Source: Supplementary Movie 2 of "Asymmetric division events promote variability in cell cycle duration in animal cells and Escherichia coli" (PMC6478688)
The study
The authors film single dog kidney epithelial (MDCK) cells and their descendants for up to about 3.5 days, track every nucleus, build lineage trees and compare cell cycle durations among related cells. They compare cells given non-targeting siRNA with cells given siRNA against ninein, a centrosomal protein.

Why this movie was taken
It is the example of the ninein siRNA condition; its tracks gave lineage tree ID16. The cells express YFP-tagged histone 2B, which labels chromatin and so shows nuclei and mitotic chromosomes. Widefield imaging with a x20 objective started from an isolated, sparsely seeded cell. Left: fluorescence channel in grey. Right: the same channel in red with Imaris tracking marks superimposed; the track lines are coloured by time (colour bar at far right). One second on the movie clock stands for 15 min; the small clock appears to run from 0 to 4 min 10 s, i.e. about 62.5 h. Scale bar stated as 30 µm.

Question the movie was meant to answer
What do a single ninein-siRNA cell and any descendants do over time, in division, timing and position?

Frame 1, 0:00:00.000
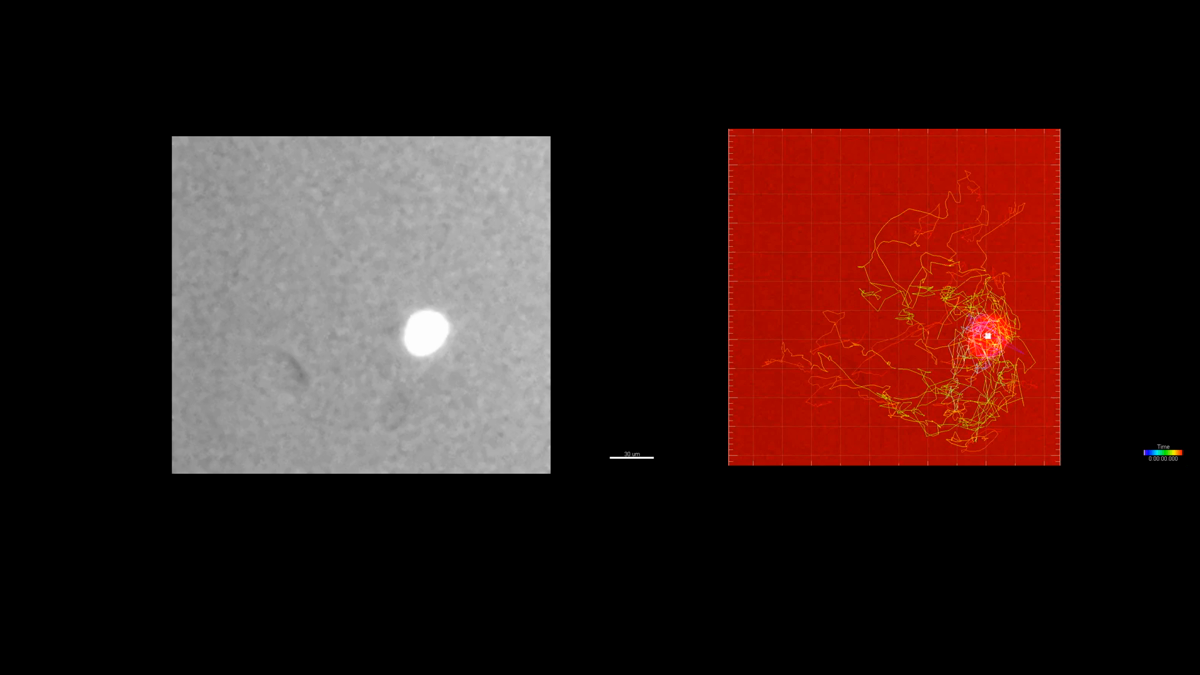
A single MDCK cell sits alone on the substrate, so every later cell traced to it should be its descendant. YFP-histone 2B marks only its chromatin; its cytoplasm, membrane and centrosomes are unseen. MDCK cells normally divide roughly once a day or faster, spread and crawl when sparse, and build cohesive epithelial islands through cadherin junctions. At each division the two centrosomes part: one daughter receives the older mother centriole, the other the younger. Ninein sits largely on the mother centriole's subdistal appendages, where it helps anchor microtubules, so centrosome age is one way that sisters could differ from birth. The siRNA should lower ninein, though nothing here reports how far, and the lineage will show whether the cells still divide, how closely relatives keep time and where they settle.

The founder now has one compact, smooth, oval chromatin mass with no second nucleus nearby, most consistent with an intact interphase nucleus. The signal is saturated, which hides chromatin texture and inflates the apparent size, so I cannot place it within G1, S or G2, or entirely exclude early mitosis. The branching tracks around it already depict the whole recording; they foretell a dispersing family but are not movement seen yet.

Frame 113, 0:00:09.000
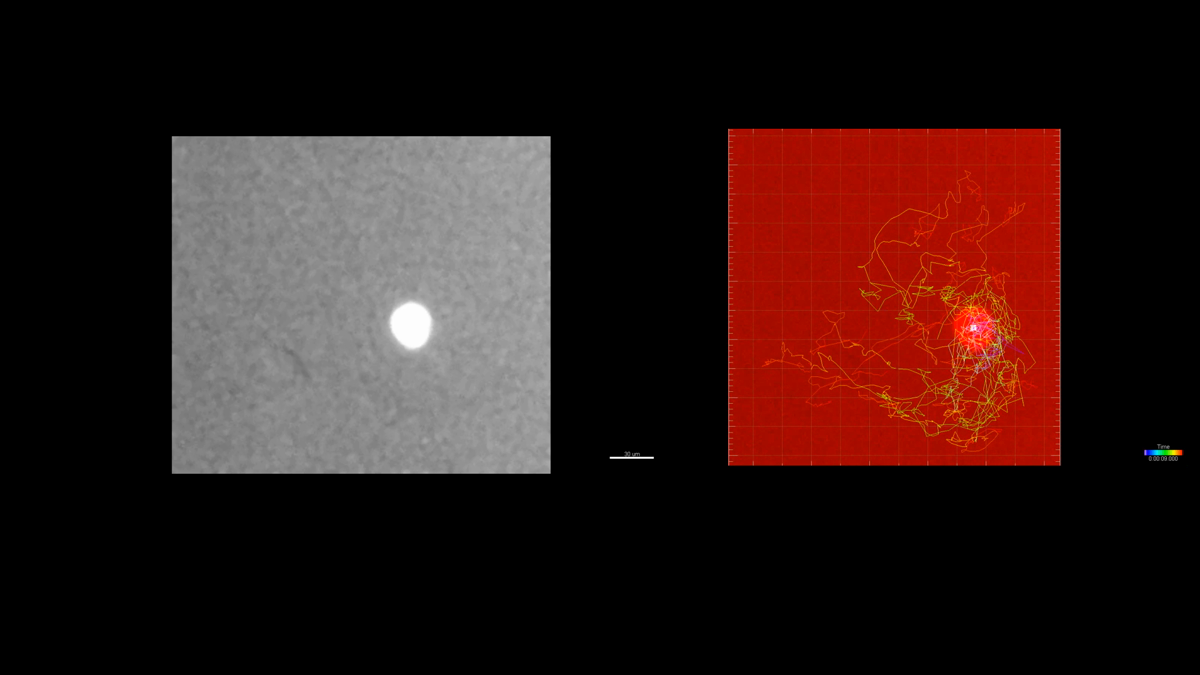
The founder stays in interphase and crawls slowly. Over about 2.25 h its H2B-marked chromatin remains one smooth mass, never condensing into a plate or separating. MDCK mitosis usually takes about an hour or less, so the early mitosis I could not exclude at the start is now unlikely. Saturation still hides whether the cell is in G1, S or G2.

The nucleus travels roughly 11 µm, about 5 µm/h, first a little in one direction and then more steadily in another, while faint background marks do not share this shift, arguing against stage drift. Probably the unseen cell body is crawling by actin-driven protrusion and actomyosin traction, with the nucleus pulled along through its cytoskeletal links, although it could also be repositioning inside a stationary cell. Its outline changes tilt and becomes slightly asymmetric, consistent with gentle rotation or cytoskeletal squeezing. One cell cannot show whether ninein loss affects this motility.

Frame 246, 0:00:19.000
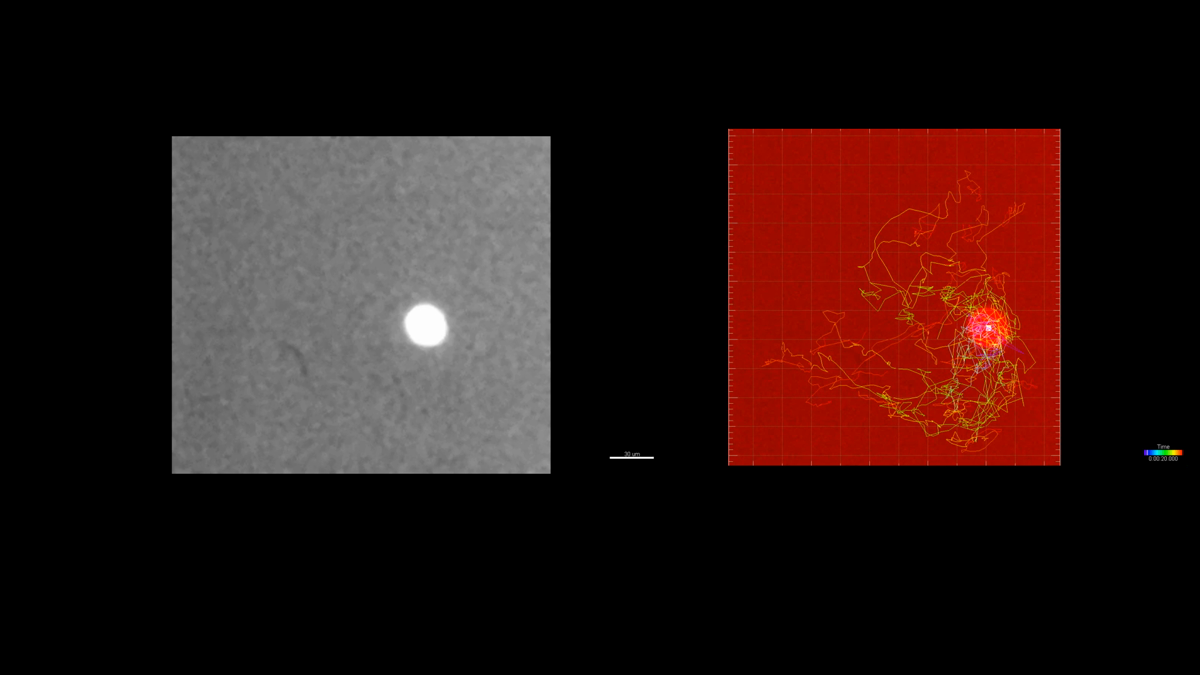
The founder is still in interphase and still wandering, now about 5 h into the recording. Its H2B-marked chromatin remains a single mass that neither condenses into a plate nor splits, so growth or DNA replication may be under way, but this marker cannot show either.

The nucleus moves another 10 µm or so net over about 2.75 h, roughly 3.5 µm/h, in small steps with sideways wobble, while a faint background mark stays put. It has turned back and now lies within about 5 µm of where it started, having covered a path more than twice its net displacement. That fits an isolated cell crawling without neighbours or an obvious cue, with protrusions forming on different sides in turn, though the unseen cell edge leaves this a guess.

The nucleus also goes from egg-shaped to nearly round and then slightly oblique. These changes are gradual and small, more like shifting cytoskeletal forces or rotation than mitotic rounding.

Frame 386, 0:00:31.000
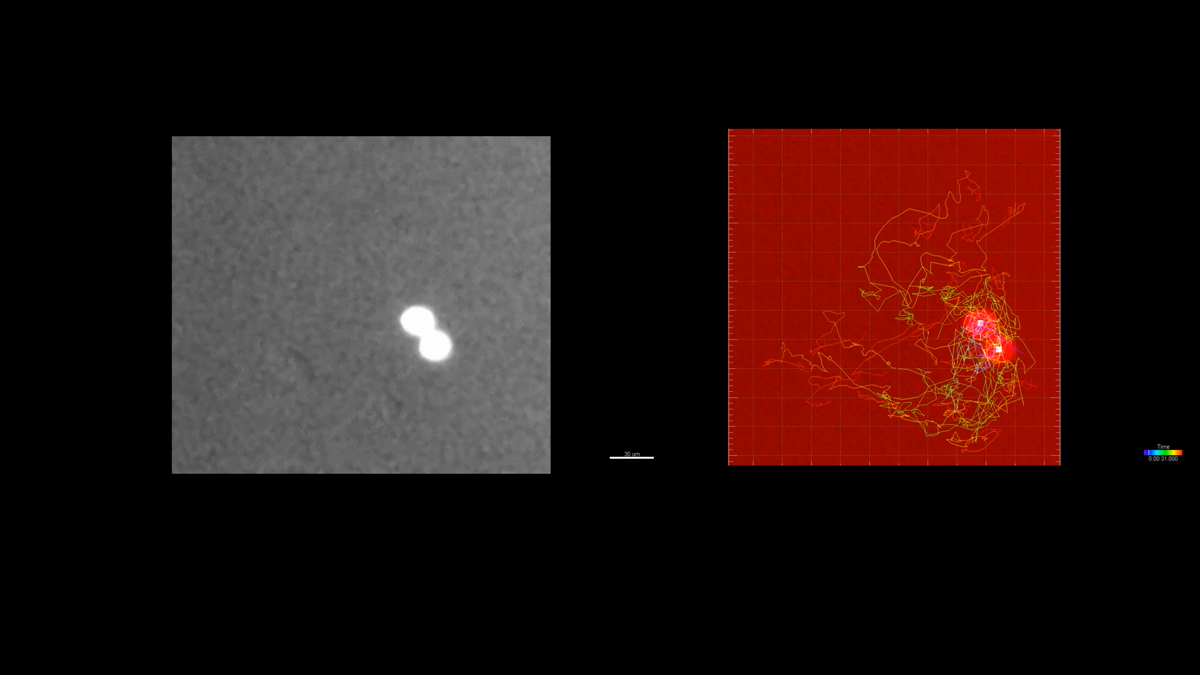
The founder has divided, about 5.75 h into the recording. Its H2B-marked chromatin first became smaller and narrower, consistent with mitotic condensation, and within about half an hour formed two similar masses roughly 26 µm apart. Since division followed so soon, the founder was most likely already in G2 in my last note, with DNA replication finished. The siRNA, however effective, did not prevent an apparently bipolar, two-way segregation. Each daughter should now hold one centrosome, but which holds the older is not visible.

Instead of dispersing, the sisters drew together until their saturated outlines merged at about 15 µm, then eased to about 21 µm; this is overlap, not fusion. Over the last hour they also circled one another, the line joining them turning one way by about 155°. Small epithelial groups can rotate without being confined, as T84 colonies do (PMC9943890), and adhesion plus crawling could explain it here, although unseen membranes leave completed cytokinesis and a junction as inferences. The sisters' cycle clocks start here; the founder's birth was unseen.

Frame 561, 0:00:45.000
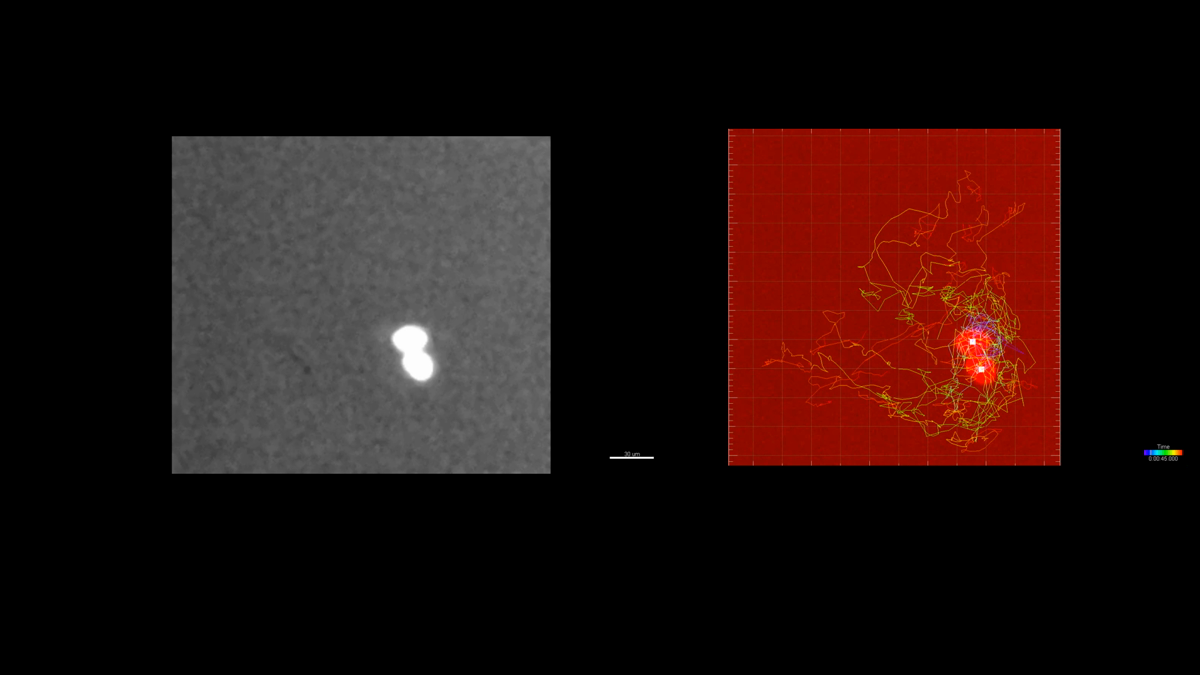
Both sisters are in interphase, about 5.5 h old, and stay together as a pair instead of scattering. Each keeps one smooth, rounded H2B-marked nucleus, with no condensation or further division. At that age they are probably in G1 or entering S, but this marker cannot tell which.

The nuclei stay about 21 µm apart at first, open a clear gap at roughly 27 µm for about an hour, then close to about 19 µm. The line between them swings one way by about 60°, back past its start and partly back again, so after their earlier turn the sisters now rock without exchanging sides. An unseen cadherin contact pulling against two independently crawling cells would explain both the tethering and the swings; an unsevered midbody could also contribute early.

The pair makes little net progress until the last 45 min or so, then moves about 15 µm together, much faster than the founder crawled. That suggests their protrusions briefly aligned, but it says nothing specific about ninein.

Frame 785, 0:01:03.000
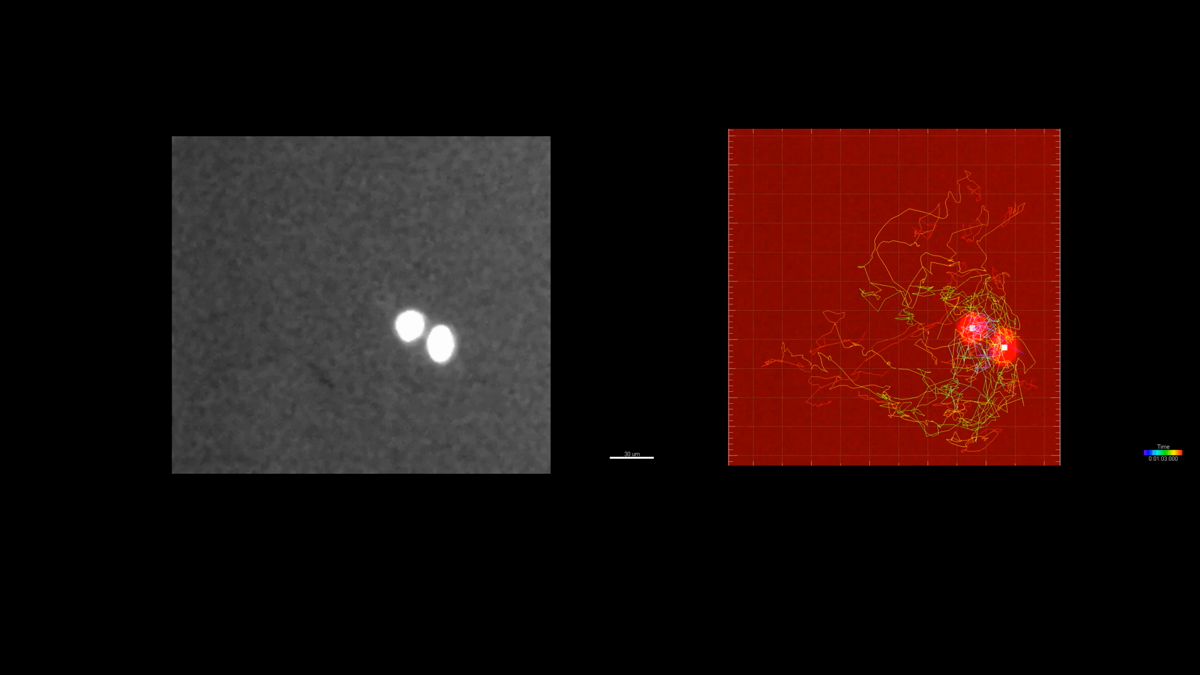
The sisters remain a tethered pair in interphase and are now about 10 h old. Neither H2B-marked nucleus condenses or divides over these 4.5 h. At this age they may be replicating DNA, but saturation hides any gain in chromatin.

The pair moves about 13 µm in the first 45 min or so, towards the territory of its earliest tracks, then hovers there, so its fast joint run just before did not become lasting migration. Meanwhile the nuclei alternate between roughly 19 and 25 µm apart. The line joining them rocks for about 3 h, then turns one way by about 170° over the last 1.5 h, so the sisters exchange sides. Adhesion strong enough to hold two still-motile cells would explain rocking and circling alike; ten hours together makes an uncut midbody a less likely sole tether.

Both nuclei often lie elongated side by side, across the line joining them. Probably the cells spread along a shared contact, though their edges are unseen. Without control cells, none of this can be attributed to ninein loss.

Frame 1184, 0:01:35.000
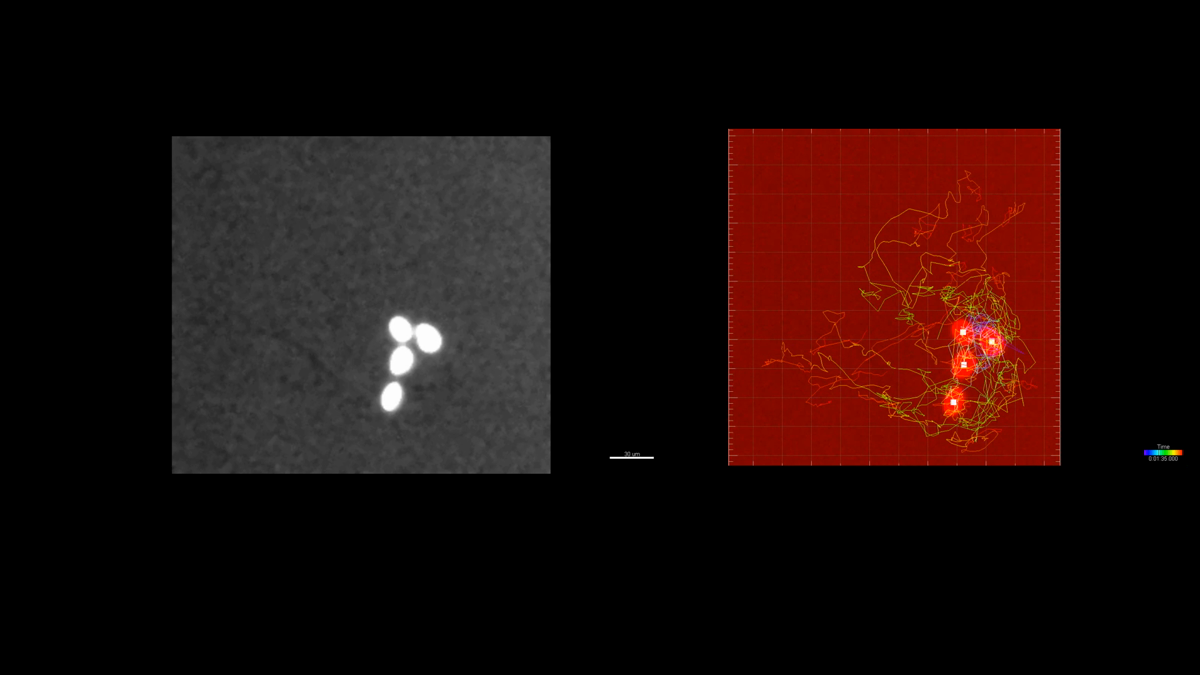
Both sisters divide, and a four-cell family now stays together. First their H2B-marked nuclei enlarge by roughly a fifth in apparent area, which fits growth and DNA replication, though saturation prevents measuring either. At 21 h one chromatin mass is a narrow bar, probably a metaphase plate seen edge-on, while its sister's is still broad and rounded. The first has split by 21.25 h and the second by 21.75 h. Their cycles therefore lasted about 15.5 and 16 h. Similar starting contents and a shared environment could produce that agreement; one pair without controls cannot reveal what ninein loss does to it.

Because the mothers touched as they divided, each pushed one daughter in among the other's. The two close pairs seen straight afterwards therefore each join cousins, not sisters. The granddaughters, now 2-2.5 h old, probably are in G1. They unfold into a hooked chain, neighbours roughly 20-25 µm apart, in which the two mothers' daughters alternate. Adhesion holding still-motile cells would explain the chain.

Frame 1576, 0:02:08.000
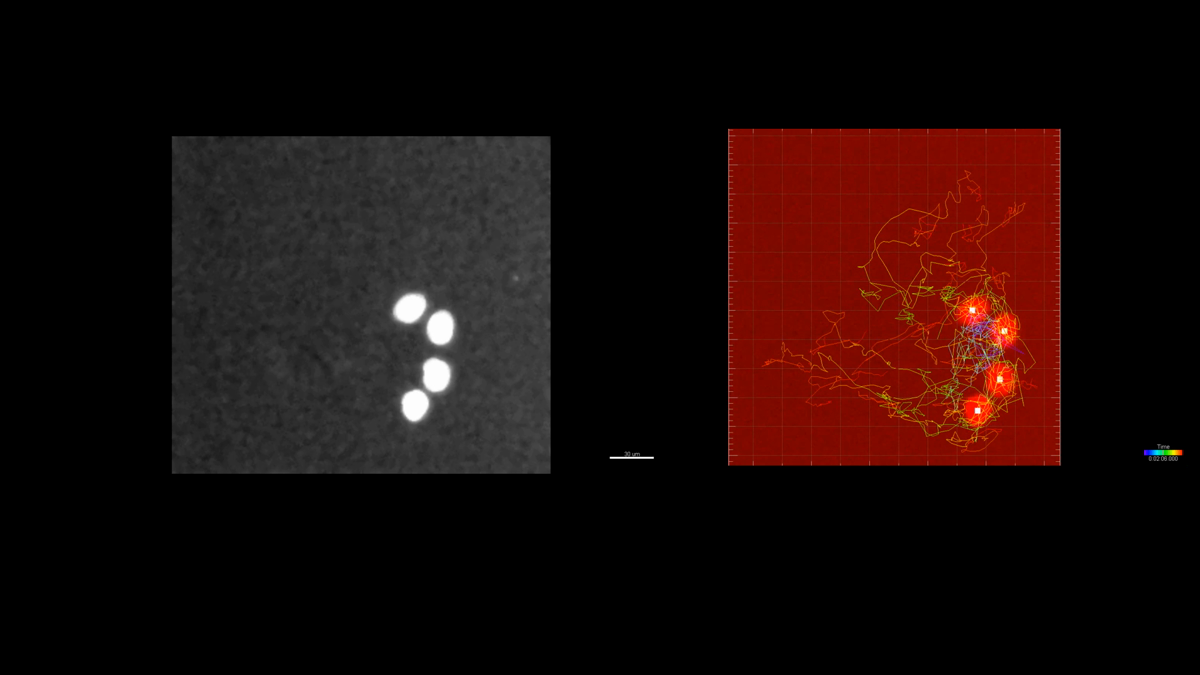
The four granddaughters stay in interphase, now about 10 h old, and keep rearranging without scattering. None of their H2B-marked nuclei condenses or splits over these 8 h. Each gradually looks larger, on average by about a quarter in area, repeating their mothers' growth. That fits cell growth and perhaps DNA replication, though cell flattening would also enlarge the outline and saturation blurs the measure.

The hooked chain proves transient: the family packs into a compact four-cell cluster about midway, then reopens through other branched and hooked shapes into an arc about 65 µm from end to end. Neighbouring nuclei are now about 25, 32 and 24 µm apart, looser than before. The group's centre shifts only about 13 µm, so most motion is reshuffling. Probably remodelled cadherin contacts let cells slide while holding them together, but the junctions are unseen. The widest gap leaves two pairs, and neither is a pair of sisters: followed image by image, daughters of the two mothers still alternate along the arc. Nothing here isolates an effect of ninein loss.

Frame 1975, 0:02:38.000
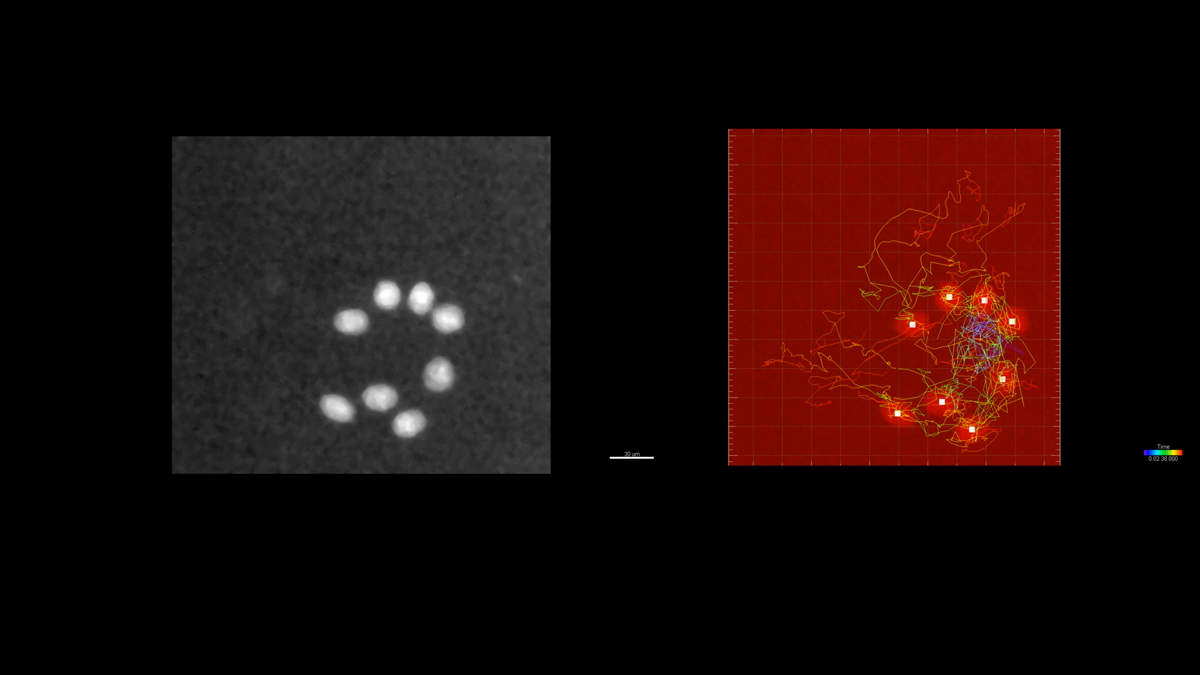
The four granddaughters all divide, making an eight-cell family, but not together. Two have split their H2B-marked chromatin by 32 and 32.5 h, the others by 34 and 34.75 h. Followed back, the early two are sisters and so are the late two. Their cycles lasted about 10.75 and 11.25 h in one pair, 12.25 and 13 h in the other, all shorter than their mothers' 15.5-16 h, so the first two were probably already in G2 in my last note. Sisters thus stay within 45 min of each other while the four spread over 2.75 h. In other mammalian lineages sisters also resemble each other in cycle length, probably through inherited size and regulators (PMC7018508). Only control lineages could link any of it to ninein.

After division the compact daughter nuclei enlarge and dim until mottled chromatin shows, consistent with decondensation and flattening, though bleaching could add. They are now about 5-7.5 h old.

The family opens into a C-shape, neighbours mostly 22-38 µm apart. Two cousins' nuclei overlap briefly and then separate. The hollow probably reflects cells crawling outward while contacts, unseen here, still hold.

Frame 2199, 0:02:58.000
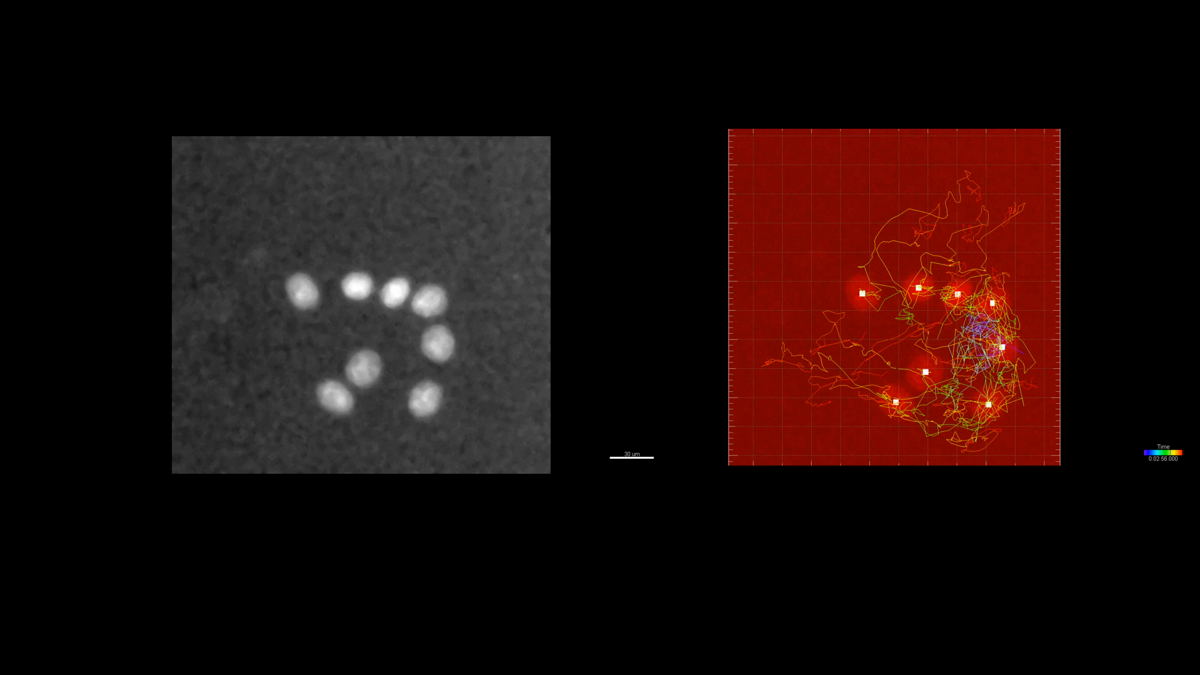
The eight great-granddaughters stay in interphase, and much of the family now circulates along its own arc. No H2B-marked chromatin condenses or splits over these 4.5 h. The cells are now roughly 9-12 h old, close to the 10.75-13 h at which their mothers divided.

The cell at the arc's open tip pulls out about 40 µm, near 8 µm/h and mostly in the second half, while the five behind it each shift about 20 µm the same way round. Such order suggests adhesion and shared front-rear polarity, with the tip cell perhaps leading, although cells following one another without pulling could look alike. The other two nuclei, which are sisters, do not follow: one enters the hollow, the other hardly moves, and the gap to the procession opens from about 26 to 46 µm. Contact there may be stretched or lost.

All eight nuclei broaden and most dim, consistent with cells spreading. The two behind the tip stay smallest in outline and brightest, yet hold little more total signal than the others, so they are probably less spread. They are not the youngest cells, so age does not explain it.

